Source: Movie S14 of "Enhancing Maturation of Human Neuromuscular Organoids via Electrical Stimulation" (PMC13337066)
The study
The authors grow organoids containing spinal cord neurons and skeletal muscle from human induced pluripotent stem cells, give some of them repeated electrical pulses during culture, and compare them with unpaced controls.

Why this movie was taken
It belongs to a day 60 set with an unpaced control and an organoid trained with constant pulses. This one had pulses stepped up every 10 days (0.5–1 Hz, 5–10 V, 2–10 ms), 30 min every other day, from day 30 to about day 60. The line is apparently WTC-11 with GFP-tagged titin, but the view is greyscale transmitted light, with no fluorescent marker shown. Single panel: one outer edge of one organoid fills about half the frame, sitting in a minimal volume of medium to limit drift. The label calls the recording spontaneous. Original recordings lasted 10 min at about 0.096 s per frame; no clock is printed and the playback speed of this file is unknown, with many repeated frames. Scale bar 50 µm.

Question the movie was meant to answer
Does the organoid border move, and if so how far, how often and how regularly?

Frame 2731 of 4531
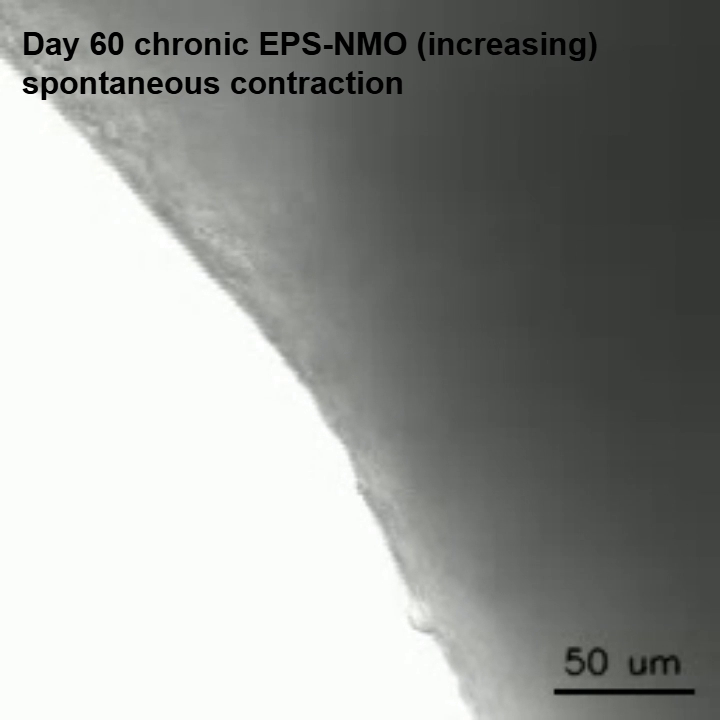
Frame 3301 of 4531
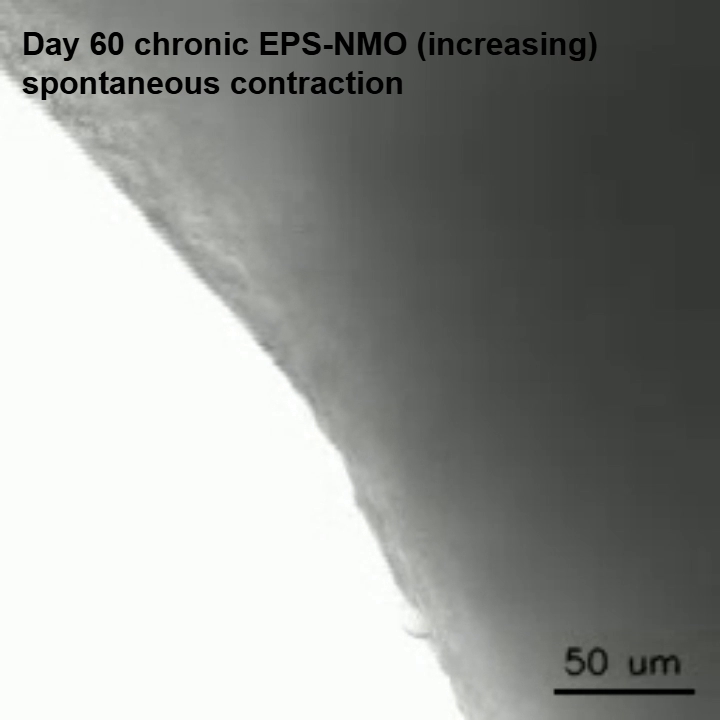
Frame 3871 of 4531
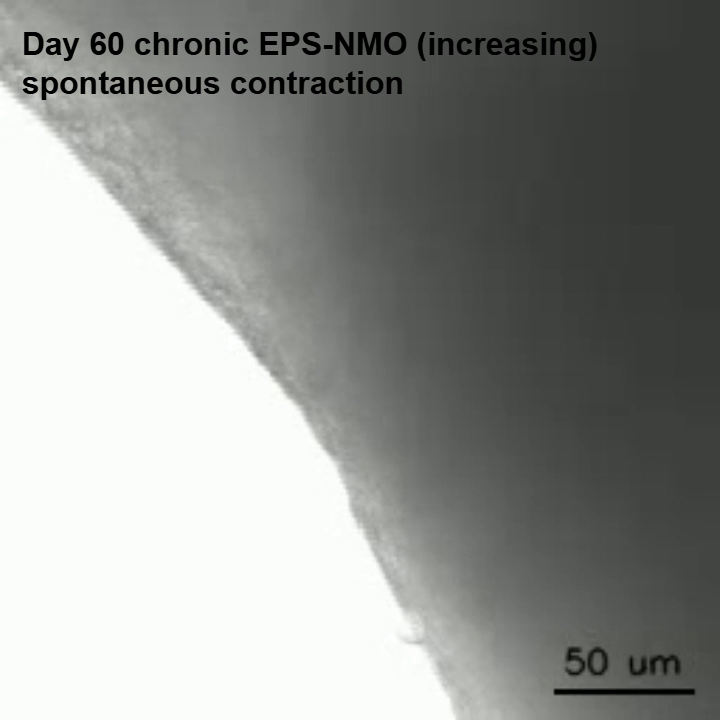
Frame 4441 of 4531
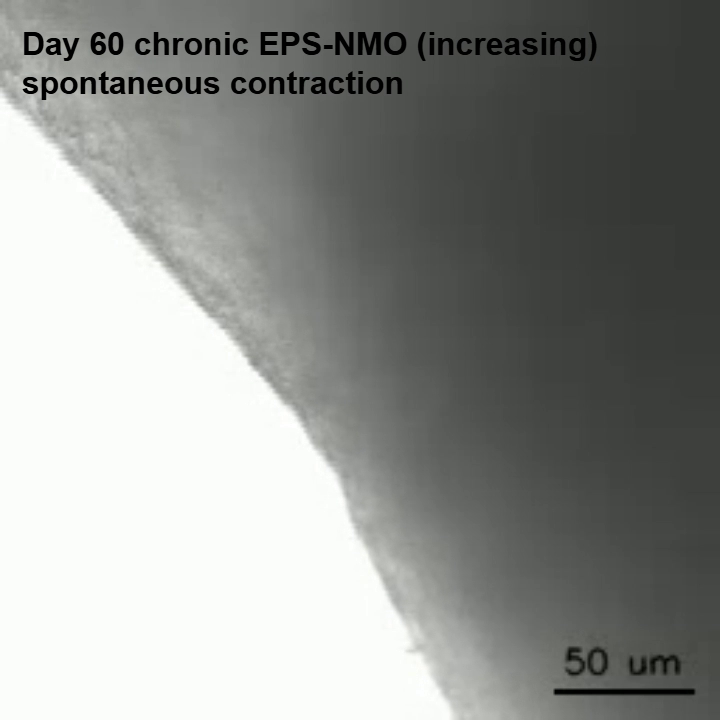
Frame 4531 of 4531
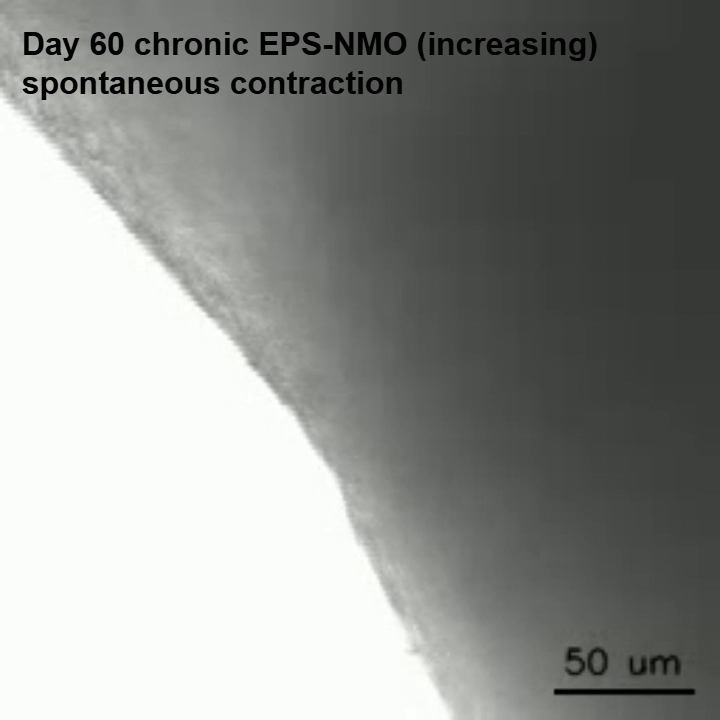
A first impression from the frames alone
Frequent contractions stop soon after an unusually placed strong pull, while the drift continues. Seen (measured in the notes): about 40 inward pulls occur before frame 3300, spaced 25-180 frames apart. Then none reaches 0.7 µm for over 800 frames, and only two weak ones follow. The last large event before the silence, near 3257, is also the first strong pull centred between step and bump. The outward creep keeps much the same pace across the transition, so the view and the organoid's gross position did not change abruptly. Known: excitable networks can fall silent after strong synchronous bursts through transmitter depletion, slow after-hyperpolarisation or receptor desensitisation. Inference: the tissue switched from an active to a quiescent state, possibly triggered by that event. With one transition, the order could be chance, and depletion or cooling of the small medium volume would fit too.

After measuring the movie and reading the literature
Organoid twitching pauses; trigger by strong pull unproven
The visible edge of one lab-grown nerve-and-muscle organoid twitches often and then goes almost still for about two minutes. Only 2 of 18 large contractions in six movies were followed by a clear drop in twitching, so the strong pull just before the pause is not shown to have caused it.

Two things first. The trigger idea was tested and the counts go against it: of 18 large contractions in six movies, 2 were followed by activity below half its former level, 9 by little change and 7 by more. The tests that could prove cause, such as calcium imaging or a pulse during the silence, cannot be run here.

What is seen concerns one border of one organoid. I tracked every eighth frame by edge position and by optical flow in eight patches. At a 0.5 µm cut there are 45 inward pulls by frame 3321, about 56 frames apart and never more than 192. None follows for 816 frames, about 108 s if the file spans ten minutes, and then three weak ones come. Step-to-step motion falls from 0.31 to 0.07 µm, with faint activity returning from about 3900. It is quiet rather than perfectly still.

This is not a file fault: no kept frames are identical, focus is steady, drift is unchanged, and injected 0.14-0.70 µm shifts are recovered. Brief twitches between samples and movement outside the view remain untested.

The event at 3257 is as described, 3.0 µm deep and the only strong pull centred between step and bump. Ordinary pulls followed at 3273 and 3321, and the larger pull at 2161 left twitching at 0.85 of its former level, against 0.26 after 3257.

Quiet runs of at least 400 frames occur in 4 of 5 other movies, including the unpaced control; S13 has none. But a long twitching phase that stops is seen only here: 0 of 5 others. S9 and S16 pass from activity to quiet, yet their active phases are short and begin with a large pull, and S12 and S17 are sparse or weak throughout. So long quiet is ordinary, while this particular stop is a single example, unlikely under scattered timing (p=0.003, chosen after the fact).

My best explanation, at 0.65, is ordinary alternation of active and quiet phases, as in embryonic spinal cord, where episodes are separated by minutes. Run-down of the small medium volume is second at 0.15: the fall was quick and some activity returned, but twitching never resumed fully. Triggering stays at 0.12.

The paper's text reports whole-recording averages and mentions no pause in the passages read. Fig. 2e plots such traces, but no figure could be opened in four attempts, so whether it shows this pause is unknown.

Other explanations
1) The strong pull caused the silence (depression, depletion, after-hyperpolarisation). For: activity after 3257 was 0.26 of that before; S13 at 2329 gave 0.35, although twitching there had been raised since the huge pull at 2001; post-episode depression is known in embryonic spinal cord. Against: 16 of 18 events show no such drop, including S14's larger pull at 2161 (0.85) and 857 (0.82); S9 6 of 6 unchanged or increased (1.12-4.73); S16 3 of 3 (1.09-1.93). Pulls at 3273 and 3321 still came. About 0.12. The site-specific version (only pulls from between step and bump silence the tissue) rests on 1 event and is untested.
2) Run-down of about 50 µL medium, cooling or light. For: late in recording, and no long active phase returns. Against: fall within about 60 frames, faint activity from 3900, a whole-border pull at 4473, large late pulls in S9, S12 and S16, stage at 37°C and 5% CO2. About 0.15.
3) Artefact of frames, compression, sampling or focus. Against: controls in checks. Very brief twitches could be missed. About 0.03.
4) Contractions continuing outside the view: not testable, so the claim covers this border only. About 0.05.

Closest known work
Nearest: PMC3625830 (opened, passages), a review of embryonic hindbrain and spinal cord. Same: spontaneous episodes separated by minutes of inactivity, post-episode depression, and major and local episodes. Differs: animal neural tissue, mostly electrical or optical recording, recurrent episodes. Left as new: only one example of a long twitching phase ending in a roughly two-minute quiet phase at a human organoid border.
PMC13337066 (source, opened): same recordings; 4 of 5 other movies opened contain long quiet runs, not discussed in the passages read.
PMC2857860 (opened, passages): chick E10 cord, an episode about every 10 min lasting up to 1.4 min. Similar alternation, different tissue.
PMC3769619 (opened, passages): cortical slices alternate bursts and silent periods. Different tissue.
PMC8346474 (opened, passages): human sensorimotor organoids with spontaneous contractions blocked by curare and botulinum toxin; no pauses treated in the passages read.
PMC7064368 (opened, passages): muscle strips quiescent or spontaneously active; no within-recording switch in the passages read.
PMC7198714 (opened, passages): spontaneous bursts in spinal slice cultures; no muscle border.

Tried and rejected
Artefact causes of the silence: duplicated frames, defocus, sampling. Faster creep after 3330: endpoint slopes suggested it, robust slopes do not. My first report said 5 of 5 other movies repeat the pause, from gaps between border frames above 0.7 µm; that counted S13 and S17 although S13 keeps twitching and S17 is weak throughout, so it is withdrawn. My first before/after ratios used means with neighbouring large events left in (S16 3.6-5.9, S9 0.34-9.3); the median test with those events masked gives smaller increases in S16 and no fall in S9, and replaces them. S9 patch tracking is unreliable in distance (net patch values from -110 to +86 µm), so S9 sizes should not be used. Earliest large events in S14 (153) and S17 (41) had too little 'before' to test.

